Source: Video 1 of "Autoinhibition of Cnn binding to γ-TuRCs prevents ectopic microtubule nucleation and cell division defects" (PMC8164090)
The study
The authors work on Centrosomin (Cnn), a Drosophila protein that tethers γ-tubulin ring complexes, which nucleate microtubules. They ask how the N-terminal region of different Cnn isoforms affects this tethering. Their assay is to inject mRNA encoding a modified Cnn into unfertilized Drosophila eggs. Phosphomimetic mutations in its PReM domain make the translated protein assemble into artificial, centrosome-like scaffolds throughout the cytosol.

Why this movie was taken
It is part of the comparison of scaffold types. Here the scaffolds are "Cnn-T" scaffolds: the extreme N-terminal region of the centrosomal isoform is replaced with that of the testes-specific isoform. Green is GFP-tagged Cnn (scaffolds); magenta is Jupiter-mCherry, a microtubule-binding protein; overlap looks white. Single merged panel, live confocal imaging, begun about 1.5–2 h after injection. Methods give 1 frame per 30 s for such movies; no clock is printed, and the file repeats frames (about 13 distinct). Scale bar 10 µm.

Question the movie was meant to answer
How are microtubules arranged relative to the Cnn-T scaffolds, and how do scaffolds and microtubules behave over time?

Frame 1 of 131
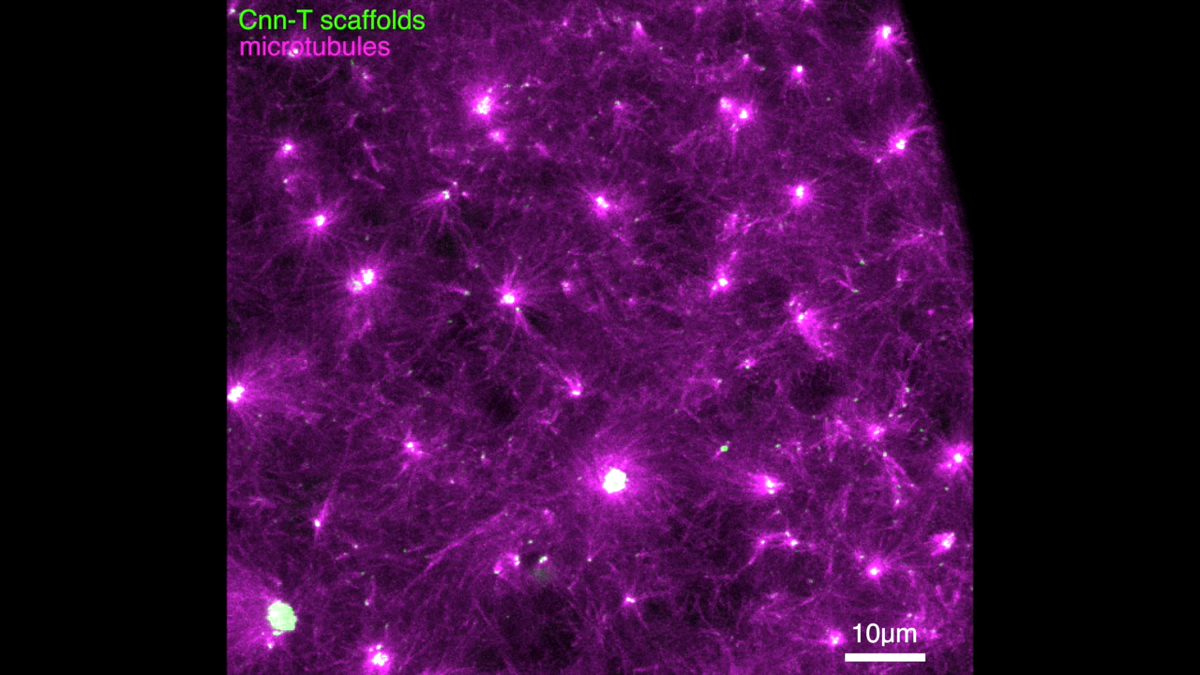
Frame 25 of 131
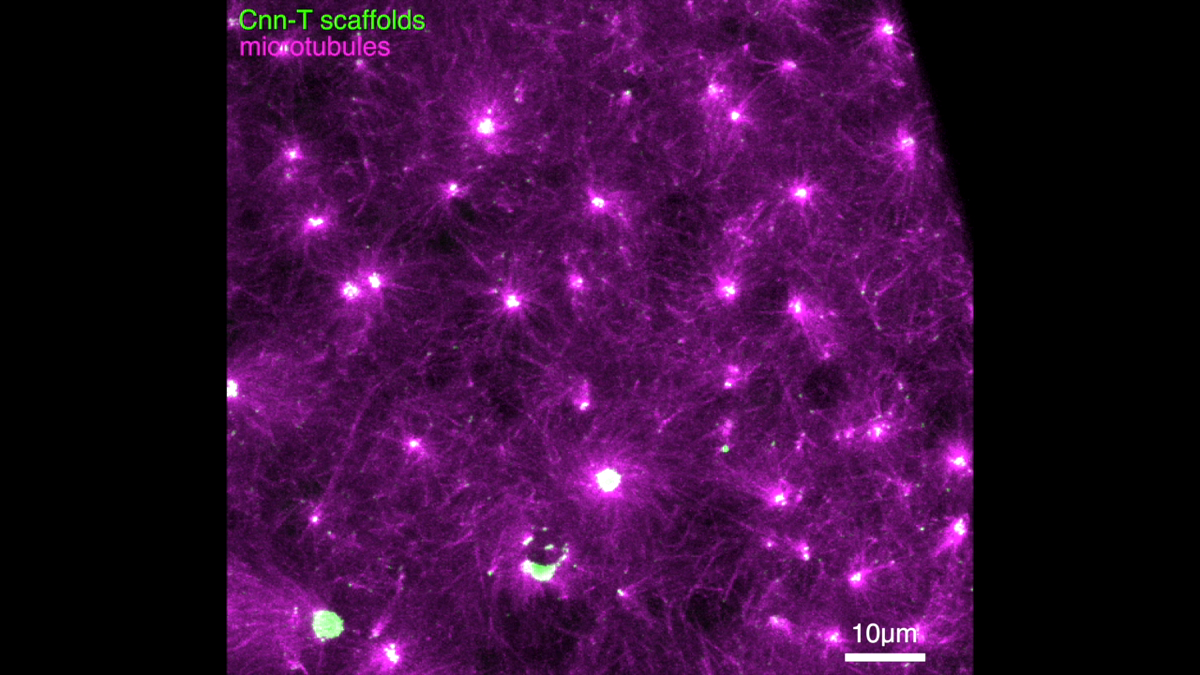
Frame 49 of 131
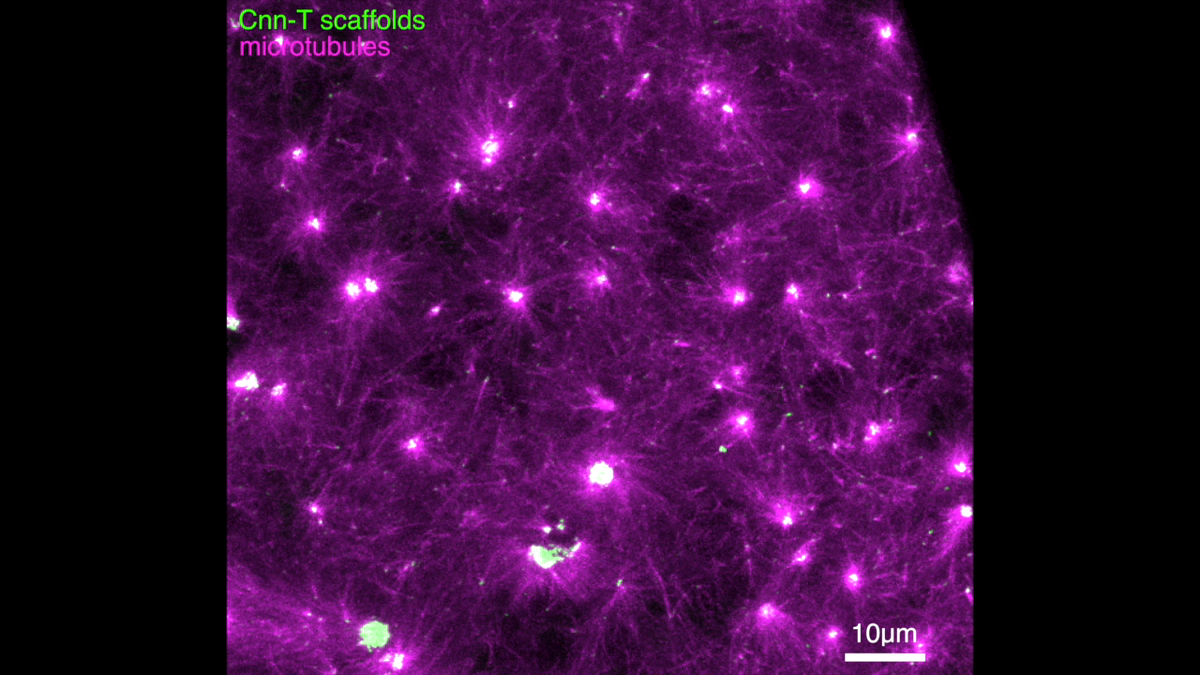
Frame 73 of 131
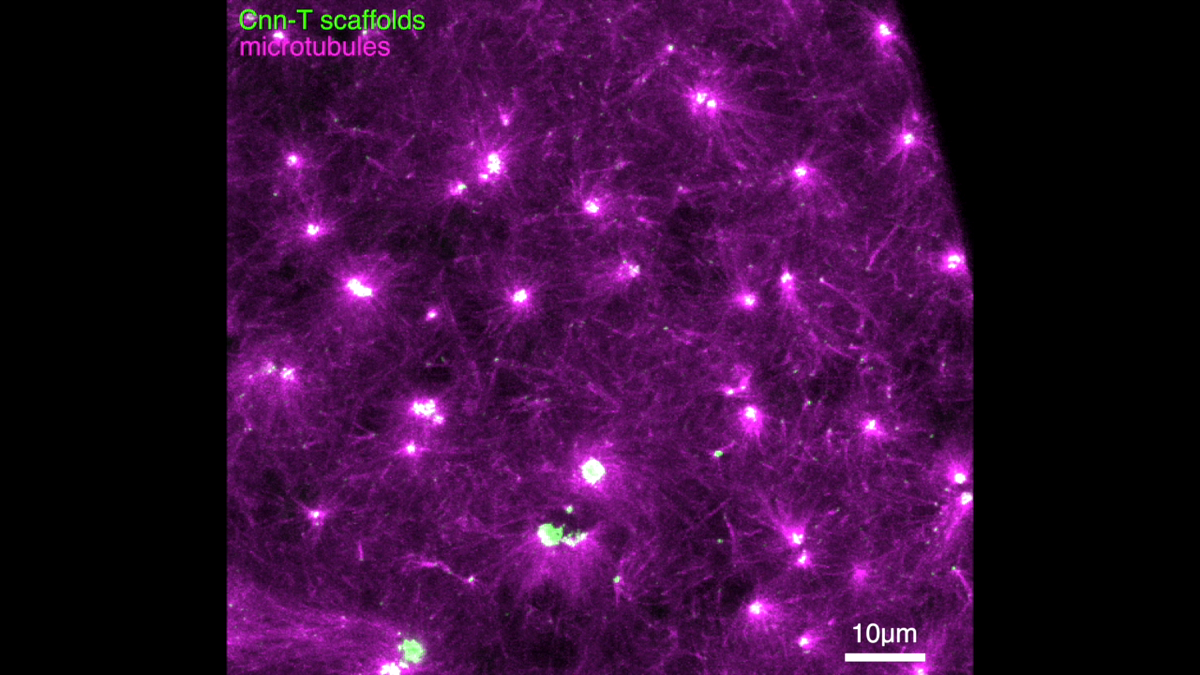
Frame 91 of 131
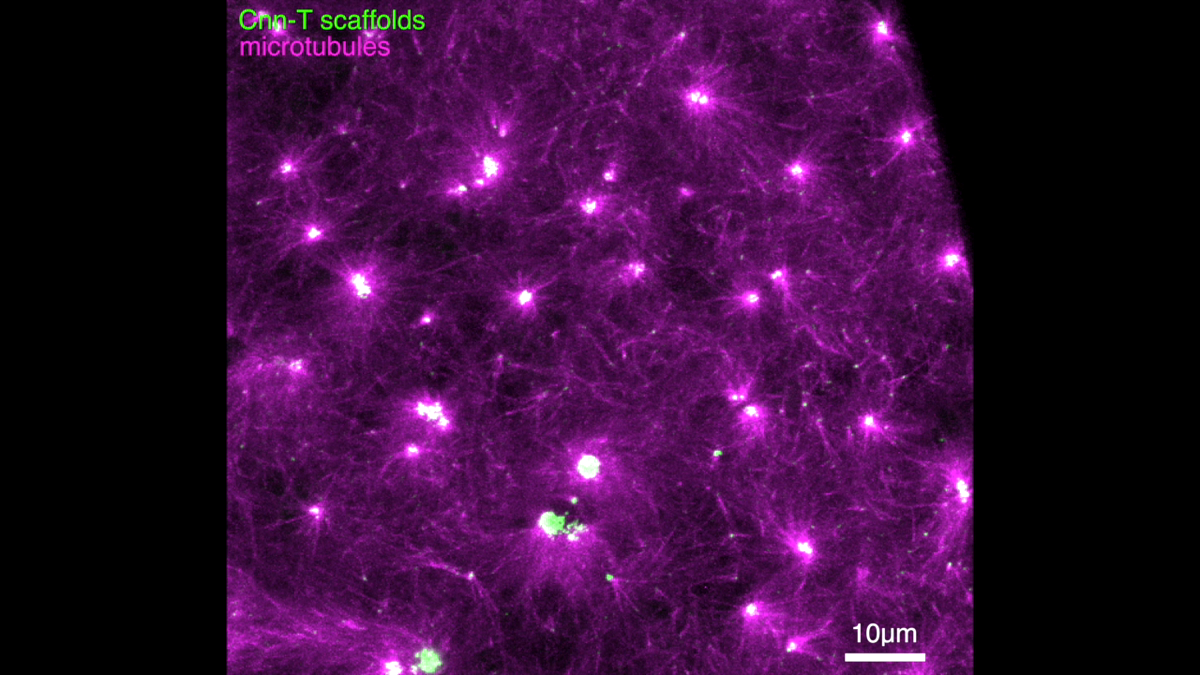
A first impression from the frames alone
A large scaffold travels persistently ahead of a one-sided microtubule plume. Frames: the scaffold keeps nearly one heading for about 24 µm by the earlier measurements, with the dense plume always behind it. The central scaffold, with a more symmetric aster, shifts little. Inference: a spontaneously polarised aster could act as a self-maintaining pusher, with drag and motion reinforcing the asymmetry. Pulling from ahead, or local flow, would also leave a trailing tail. Its small neighbour later moves with it, which supports a flow contribution.

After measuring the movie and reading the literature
A microtubule-tailed scaffold glides through the egg
One artificial centrosome in one egg glides about 24 µm in a nearly straight line with its microtubules streaming behind, as the authors themselves point out; what drives it was not tested, and across 27 scaffolds a much weaker one-sidedness shows up mostly after movement instead of predicting it.

What drives the scaffold cannot be settled here. Cutting the plume, tracer beads and microtubule polarity are all missing, and the plume's far end lies outside the field. The one test the file allows, whether one-sidedness predicts later movement, came out negative: early asymmetry against late movement gives cosine -0.02, p 0.45 in 25 tracks, and asymmetry size does not correlate with net speed in 27 tracks (rho 0.08).

The observation itself is sound, for one scaffold in one egg. The movie has 11 real images, 5 min at the published interval. For 2.5 min the lower-left scaffold advances 2.8-3.3 µm per image on an almost constant heading; the total is about 24 µm, less certain after it touches a neighbour and meets the bottom edge. Dense Jupiter signal lies behind it in 11 of 11 images. Stage drift is excluded. Bulk flow is unlikely: surrounding texture shifts 0-3 px per image against the scaffold's 11-26, and the neighbour cited as evidence for flow moves about 5 µm and is overtaken. The plume seems to lengthen rather than be carried along. Pushing therefore remains the leading explanation for this scaffold, at about 45%, helped by ablation evidence for pushing in Drosophila explants (PMC10911390). Its tail brightness, however, does not track its speed (rho -0.20).

Other scaffolds caution against generalising. Close to the scaffold, asymmetry trails motion in 16 of 27 tracks and leads in 4. It is stronger after a step than before (21 of 27 tracks, p 0.0018), and an empty-site control shows no such bias (0.06 against -0.46, 13 tracks). This suggests the aster is partly left behind by movement. The lag weakens in wider rings and is gone at 30-70 px, and a weak bias before steps remains, so this is a hint from one egg. It does not explain the giant plume, already present in the first image.

The crescent near the centre is no clean repeat: it starts before its tail brightens and closes on the round scaffold from 15 to 4 µm. None of three other movies opened repeats the steady glide; a giant scaffold in Video 4 moves partly toward its plume, and one in Video 3 moves with at most faint microtubules.

The source paper already states the finding in text and caption. Figures 1, 3 and 4 do not plot it. What is left as new is the tracking, the flow check and the order of asymmetry and movement.

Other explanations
1) Motion from another cause with the aster left behind (about 20% for A). FOR: near-aster asymmetry trails motion, mean cosine -0.40, p 0.002; 16 of 27 tracks trail (cos < -0.5), 4 of 27 lead. Stronger after a step than before, -0.41 v -0.16, p 0.0018, 21 of 27 tracks; without A and C p 0.0015, 20 of 25. Early movement predicts late asymmetry (-0.41, p 0.001). Empty-site control for static background: cosine 0.06 against -0.46 real, 13 tracks. AGAINST: the lag fades with ring size, p 0.0018 (6-35 px), 0.015 (12-45), 0.058 (20-55), 0.55 (30-70); 'before' is itself weakly negative in all tracks (-0.16, CI -0.31 to -0.01), so some leading role is not excluded. A's plume is tens of µm long, far beyond this effect.
2) Pulling from ahead, by dynein or an attracting aster (about 15%). FOR as a mechanism in this egg: crescent C moves 11.6 µm toward D, separation 15.0 to 4.2 µm, already moving when the signal behind it was below field median (0.61, later 1.56). AGAINST for A: no dense array ahead; A passes B.
3) Bulk flow (about 12%). AGAINST: checks, B overtaken. Flow confined to the plume or out of plane is not excluded; B does drift the same way.
4) Sliding against an off-field aster (about 8%). Spindle-like arrays form in V2, V3; the left end is not visible.
5) Artefact: drift excluded. A red-green offset against motion exists (slope -0.12 of a step), too small for the plume; population results survive recentring.

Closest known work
Nearest is PMC8164090 itself (opened): same scaffold, same link of one-sided microtubules with mobility. Left as new: tracks and speed of A, a local flow check, and the order of asymmetry and movement in 27 tracks.
PMC10911390 (opened in passages): Drosophila explant asters are driven by microtubule-dependent pushing, shown by asymmetric ablation and colchicine; maximum 0.05 +/- 0.02 µm/s against about 0.1 µm/s for A. Differs: centrosomal asters, radial repulsion, no persistent one-sided tail in the passages read.
PMC5414183 (opened in passages): oocyte nucleus migrates with Jupiter-GFP mostly behind it in 31 of 31 events; ablation read as pushing, with the authors' own caution. Same geometry, different object.
PMC7759381 (abstract only): frog-extract asters co-move with cytoplasm. PMC5838244 (abstract only): C. elegans aster migration and drag.

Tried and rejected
First dipole measure with neighbours only partly masked was contaminated by adjacent asters; replaced. C as an independent repeat of the pusher: rejected. B as evidence for flow: weakened, since it is overtaken. A-tracker after frame 61 in a check jumps as A and B merge; a check/7 positions used. Texture matching within 45 px of A is unreliable (bootstrap sd 8.6 px). One-sidedness as a predictor of mobility: no relation per step (rho 0.07) or per track (rho 0.08, p 0.69); the large-scaffold step value of 0.62 is non-independent and dominated by few tracks. Of the nine most asymmetric tracks, only A (24.3), 43 (9.9) and 28 (8.0 µm) moved over 6 µm, while C moved 11.6 µm with almost no mean asymmetry.

